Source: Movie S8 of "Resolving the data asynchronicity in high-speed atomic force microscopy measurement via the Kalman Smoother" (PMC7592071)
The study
In high-speed atomic force microscopy (HS-AFM) a probe tip raster-scans a surface and records height one pixel at a time, so the pixels of one frame come from different moments. The authors test statistical filtering methods on simulated and real HS-AFM movies.

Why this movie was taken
It is the unprocessed real recording used as input for one test. The sample is FlhAC, the cytoplasmic domain of the bacterial flagellar biosynthesis protein FlhA, on a surface; no cells and no fluorescent marker. Its solved structure has four domains. Single panel, 60 × 60 pixels, axes in pixels, 0.983 nm per pixel (about 59 nm across). Colour shows height, from black (low) through red and orange to white (high); the colour bar runs 36 to 45, unit not printed. Black lines are height contours. The paper describes a 26-frame fragment; this file has 24 frames. Frame interval is not given and no clock is printed.

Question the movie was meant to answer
What shape does the molecule show in raw frames, does it change between frames, and how clean is the height signal?

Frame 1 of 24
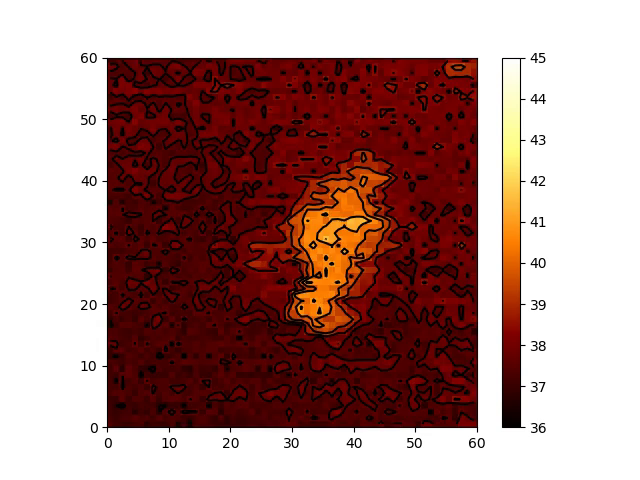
FlhA is a membrane protein of the bacterial flagellar type III export apparatus. Its cytoplasmic domain, FlhAC, normally forms a nine-subunit ring at the flagellar base, where chaperones dock and deliver flagellar subunits for export. Crystal structures and simulations show that its four domains, D1 to D4, can shift between open and closed arrangements, and this flexibility is thought to help switch which substrates are exported. Here FlhAC lies on a surface without membrane or partners, so the movie probes only its surface shape and motion, and whether raw height data can separate real motion from noise.

FlhAC starts as one elongated, asymmetric particle, about 29 nm long and 12 to 17 nm wide, with a broad body tapering to a narrower end. It stands roughly 3 units above the surface, and its highest part is a short ridge across the broad body. Four domains cannot be told apart. A single FlhAC is under 10 nm across, so tip broadening, drift during the scan or more than one subunit probably contributes to this size. No closed ring is visible. The bare surface varies by about 1 unit and breaks into contour specks, so the overall outline is secure but the ragged edges, the low spur beside the body and pixel-sized pits are not.

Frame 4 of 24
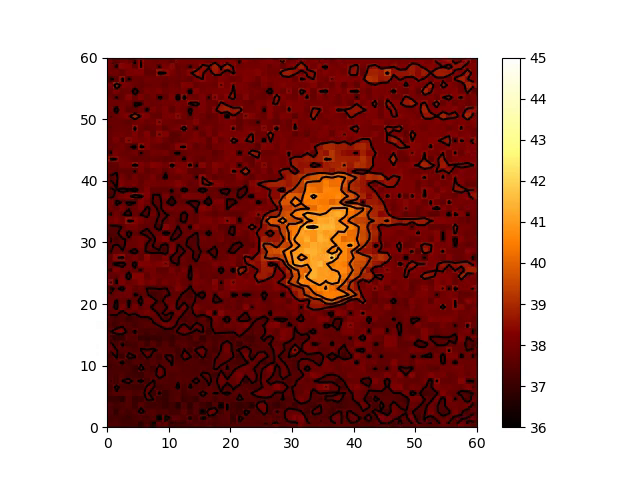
FlhAC changes from a long, tapering particle to a compact, rounded one in a single frame step, losing its narrow end and shortening from about 29 nm to 21 nm. It then stays compact for three frames. The high ground spreads from a short ridge to a plateau over much of the body, but the bare surface also reads slightly higher, so any gain in the molecule's own height is small.

The domains may have folded together, but the first shape could also be one molecule smeared as it moved during the scan, or a second subunit that left. One elongated frame cannot separate these. The compact body then creeps roughly 5 nm back toward where the narrow end lay, leaving a low shelf behind it, so FlhAC is probably held only loosely on the surface.

The low spur I called insecure recurs on the same flank in all four frames, so it may be a flexible low part or a tip-shape artefact rather than random noise.

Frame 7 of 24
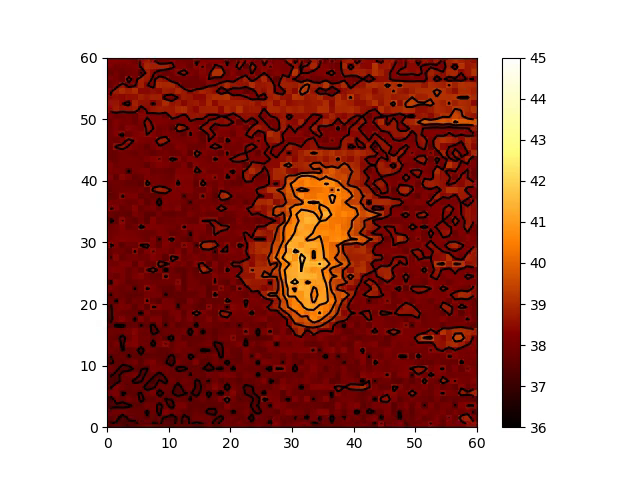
FlhAC first becomes more compact, then lengthens again, so its compact form was not a one-way collapse. The body shortens to about 19 nm, stretches in the next frame to about 27 nm, and is still about 24 nm long now. The end beside the low shelf barely moves while the opposite end reaches out on the side where the narrow end first lay. The body narrows from about 15 to 12 nm between its compact form and now, while its apparent volume and its peak, about 3 units above the surface, end almost unchanged, as if the same material were redistributed.

This weakens my idea that a subunit had left, and favours domains swinging apart and together or a loosely held molecule pivoting. At greatest length, though, the edges are jagged and the apparent volume is about 30% higher for that one frame, so part of the molecule was probably recorded twice as it moved. The stretch itself remains in the smoother outline now, so smear alone is less likely. The high ground changes from broken patches to a curved ridge with a lower shoulder, which still cannot be assigned to domains. The raised band across the bare surface is probably a scan-line offset, not protein.

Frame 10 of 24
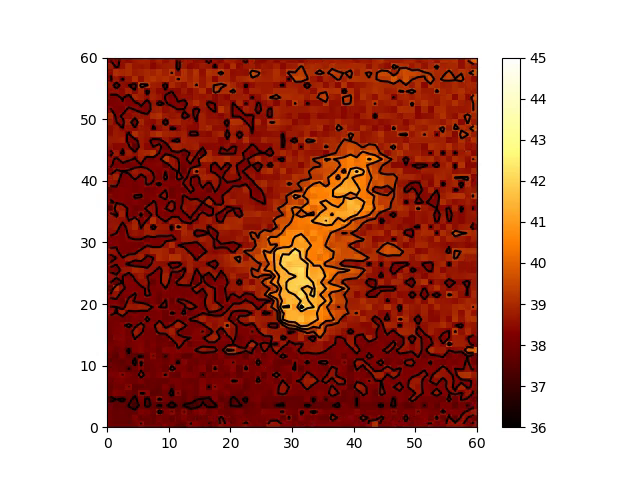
FlhAC opens from a single body into a bent, two-lobed particle, about 31 nm long. The end beside the low shelf reaches outward and sideways mostly in the first frame step. The new bend then persists, while a lower saddle between the lobes becomes clearer. The opposite end stays within about 1 nm, so the mobile end has switched since the last interval.

A rigid body pivoting would turn as a whole, so hinge-like motion, perhaps domains swinging apart, now fits better. A persistent bend over three frames also makes smear during one scan an unlikely sole cause. However, the lobe centres lie about 16 nm apart, far for domains of one FlhAC, so I played down a second subunit too soon: two touching subunits remain possible.

The anchored lobe peaks near 42, about 1 unit above the swinging lobe, but the surrounding surface also rises roughly half a unit, so little of its gain is certain. Spiky flanks remain unreliable.

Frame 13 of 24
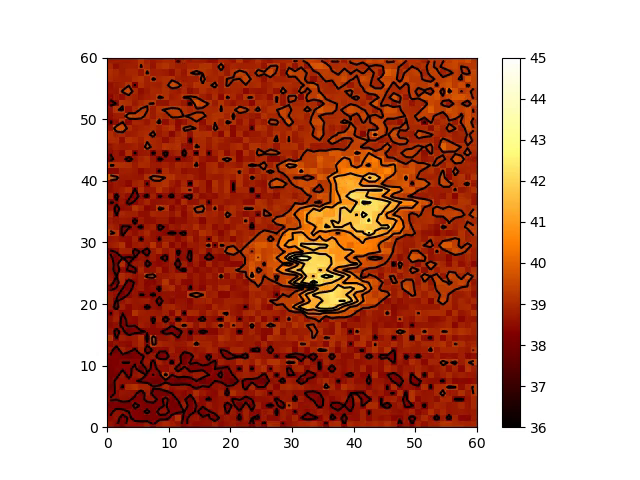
FlhAC changes its internal arrangement more than its overall reach: the two lobes merge, then separate again. They first stay joined by a bridge along one side, with a deep notch opposite. In the next frame the high ground sits mid-body and fills the former saddle, leaving only a small lower rise near the far tip, and the lobe I called anchored thins at its outer end. That lobe's peak has moved about 6 nm inward, so "anchored" was too strong. Now two lobes are distinct again, with centres about 13 nm apart, while total length has slipped only from about 31 to 27 nm.

This reversibility fits domains flexing about a hinge, but two subunits rocking against each other would look similar, and the wide lobe spacing still favours keeping that option open.

The swinging lobe now also reaches about 42. The surface reads about a third of a unit higher, but the lobe gains roughly half a unit above it as well. The break splitting the other lobe follows the scan lines, so it probably reflects motion or poor tip tracking, not a third domain.

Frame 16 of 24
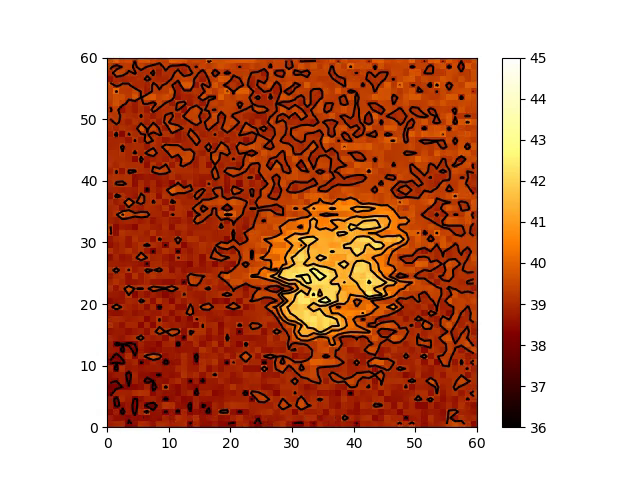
FlhAC stretches along a narrow neck, then folds into a broad, compact particle. It first lengthens from about 27 to 31 nm, no more than its earlier longest form, with lobe centres about 17 nm apart. The swinging lobe holds its place within about 1 nm; it is the other lobe that slides roughly 4 nm outward and then comes part of the way back. The swinging lobe next draws in, and now a high patch that is probably this lobe sits beside the other, about 10 nm away. The particle has shortened to about 22 nm but spread to roughly 20 nm wide, so it has rearranged rather than simply lost a lobe.

This path suits folding about the neck, as domains closing around a hinge might do. However, 17 nm is far for domains within one FlhAC of known size, so two linked subunits moving side by side stay possible; nothing here counts subunits.

Streaks along the scan lines beside the neck just before folding suggest that part of the particle moved, or the tip lost tracking, mid-scan. The previously split lobe is whole in the next two frames, supporting the split as an artefact. Its peak stays near 42, giving no clear height change.

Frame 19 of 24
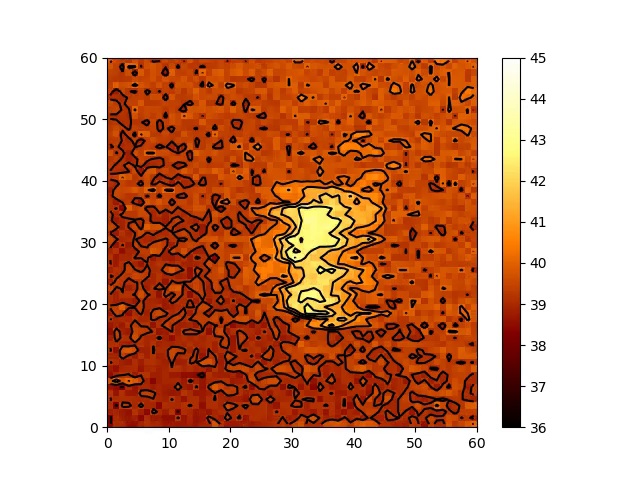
FlhAC unfolds from its compact form in one frame step, then contracts again, so the fold was reversible. One lobe stays within a few nanometres while the other reaches out, stretching the particle from about 22 to 36 nm, its longest yet, with lobe centres about 22 nm apart. The far lobe then returns to within 11 to 13 nm and finally shifts about 6 nm sideways, leaving a straight bar about 24 nm long.

Taken literally, such spacing is more than twice the size of one FlhAC. But in the stretched frame the apparent volume is also the largest so far, about a quarter above the average, and drops by about 30% in the next, so part of the protein was probably recorded twice as it moved; scan-line breaks in the near lobe fit this. The stretch therefore does not show two subunits. In other work, FlhA's flexible linker binds neighbouring subunits and helps rings form on mica (PMC8166844), so a linked pair is possible. Against it, a later HS-AFM study with the same field size and pixel count treats its particle as one FlhAC opening and closing (PMC13507418).

The far lobe now peaks near 43. The nearby surface has also risen, but the lobe still stands about 0.6 unit higher above it than before. It may have tilted up or packed against its partner, but one frame cannot confirm this.

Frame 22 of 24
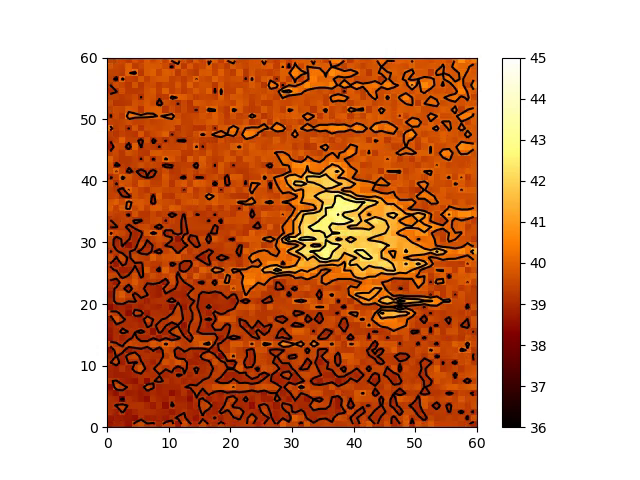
FlhAC bends, stretches and then shifts its grip on the surface. The straight bar first curves into a crescent with lobe centres about 10 nm apart, and next its far end reaches about 7 nm further as a narrow, lower arm. The near lobe, until now the steadier one, then leaves its site, which returns to bare-surface height. The particle gathers beside it as a broad wedge about 24 nm across, its longer side now lying nearly across the old long axis, so that lobe was only temporarily held.

Just before this shift, the near lobe is cut off flat along a scan line, and a patch almost as high lies about 8 nm beyond it. The patch is gone one frame later, so the lobe probably hopped mid-scan and was recorded twice, rather than shedding a subunit. A faint streaked remnant beside the wedge suggests similar motion.

The far lobe, near 43 in the bar, loses about a quarter of a unit above the surface in the crescent and a little more in the next frame, so I would not read its height as lasting tilting or packing. The wedge's lobes cannot be matched to earlier ones, leaving flexing domains and two linked subunits unresolved.

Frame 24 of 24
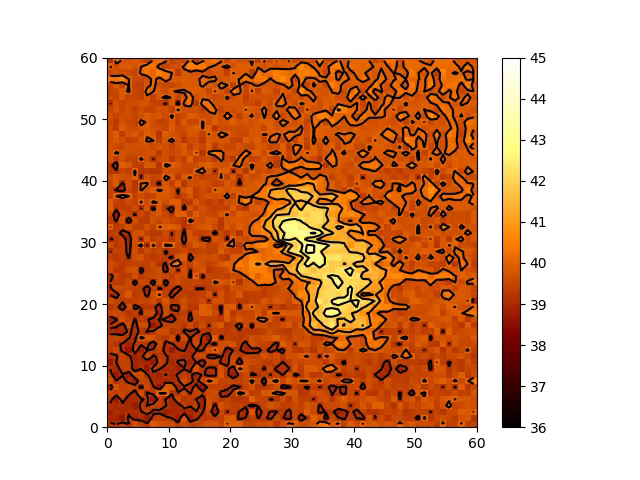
FlhAC draws back into an elongated, two-lobed shape in one frame step and then holds it, but in a new orientation. The wedge narrows from about 24 to 15 nm across, and its high ground separates into lobes about 10 nm apart; one frame later they lie about 11 nm apart in a particle roughly 25 nm long. Its long axis is now turned by about 55 degrees from the lean it kept before the wedge, and the near lobe's former site stays mostly empty. FlhAC has therefore settled in a new pose on the surface rather than returning to the old one, as expected if its contacts are weak and exchangeable. The return of two lobes suggests a flexible connection that survives folding and sliding.

The streaked remnant vanishes, supporting mid-scan motion rather than a shed piece. The peak still stands about 3 units above the surface, as at the start, so the shape changes bring no clear lasting height change. A notch across the higher lobe follows the scan lines and is probably not a domain boundary.

Lobes that repeatedly part and rejoin are the robust result. Their wide spacing could mean two linked subunits, but tip broadening and motion during the scan also enlarge one moving molecule, so raw frames do not choose between them.

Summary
In cells, FlhAC normally forms a ring in the flagellar export apparatus, where flexible domains help it bind chaperones and their cargo. Here the protein lies alone on a surface, so only shape and movement are tested. No interval is given, so times are frame numbers; a published FlhAC recording with the same field and pixel count took 66 ms per frame (PMC13507418), so this movie may span under 2 s.

FlhAC starts as a tapering particle about 29 nm long (frame 1), becomes compact (frames 2–5), then lengthens (6–7). It opens into a bent, two-lobed shape (8–10), whose lobes merge (12) and separate again (13). It stretches to about 31 nm (14), folds compactly (16), and appears about 36 nm long (17) before contracting to a bar (19). It then bends, extends and shifts its site, becoming a broad wedge (20–22), before regaining two lobes with its long axis turned by about 55 degrees (23–24).

The particle thus moves reversibly between compact and extended forms and changes its pose on the surface. A flexible connection probably joins its lobes, but whether these are domains or two subunits remains unresolved.

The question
Partly. Raw frames show an irregular particle, usually elongated, with one body (frames 1–7) or two lobes (clearest in frames 8–10, 13–14 and 23–24); they never clearly show four domains. Its shape clearly changes between frames, because compact and extended forms recur and the two-lobed form persists over several frames.

The height signal finds the molecule easily but not its detail. Pixel noise is about 0.2–0.3 unit against a particle roughly 3 units high. The larger faults are the bare surface, which shifts in bands (frame 7) and drifts upward by about 2 units, and motion during the scan. The peak rises with the surface, so the molecule itself does not grow taller. Scan-line breaks cut the protein in frames 13 and 24, and frame 21 probably records one lobe twice. Outline and lobes are usable; fine contours and single-frame extremes are not. The Kalman-smoothed version cuts the frame-to-frame scatter to less than half and keeps the two lobes, but blends brief events such as the fold and the frame 21 patch into their neighbours.

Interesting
1. The lobes sit about 9–22 nm apart, too far at the upper end for domains within one FlhAC. Two subunits could be joined, perhaps by their linkers, which help rings form on mica (PMC8166844). But the most stretched frames (6 and 17) also show the largest apparent volumes, as double recording of a moving molecule would give, and a similar recording was analysed as one FlhAC opening and closing over several frames (PMC13507418). I lean slightly to one molecule enlarged by tip and motion (low confidence). Mass photometry, known monomers and dimers, and linker-deleted protein would test this.

2. A low spur, about 0.5–1 unit high, stays at the same surface site in every frame, while the taller body slides, folds and turns. A tip artefact should follow the body, so I favour separate adsorbed material or a surface-held flexible part (moderate confidence that it is fixed to the surface, low on what it is). Imaging after the particle leaves, or labelling one terminus, would help.

3. The mobile end changes, and the steadier lobe finally leaves its site (frame 22) before the particle settles at a new angle. FlhAC may swap weak surface contacts, although the tip could push it (moderately sure of weak attachment, unsure of cause). Varying force, scan direction and surface charge would separate these.

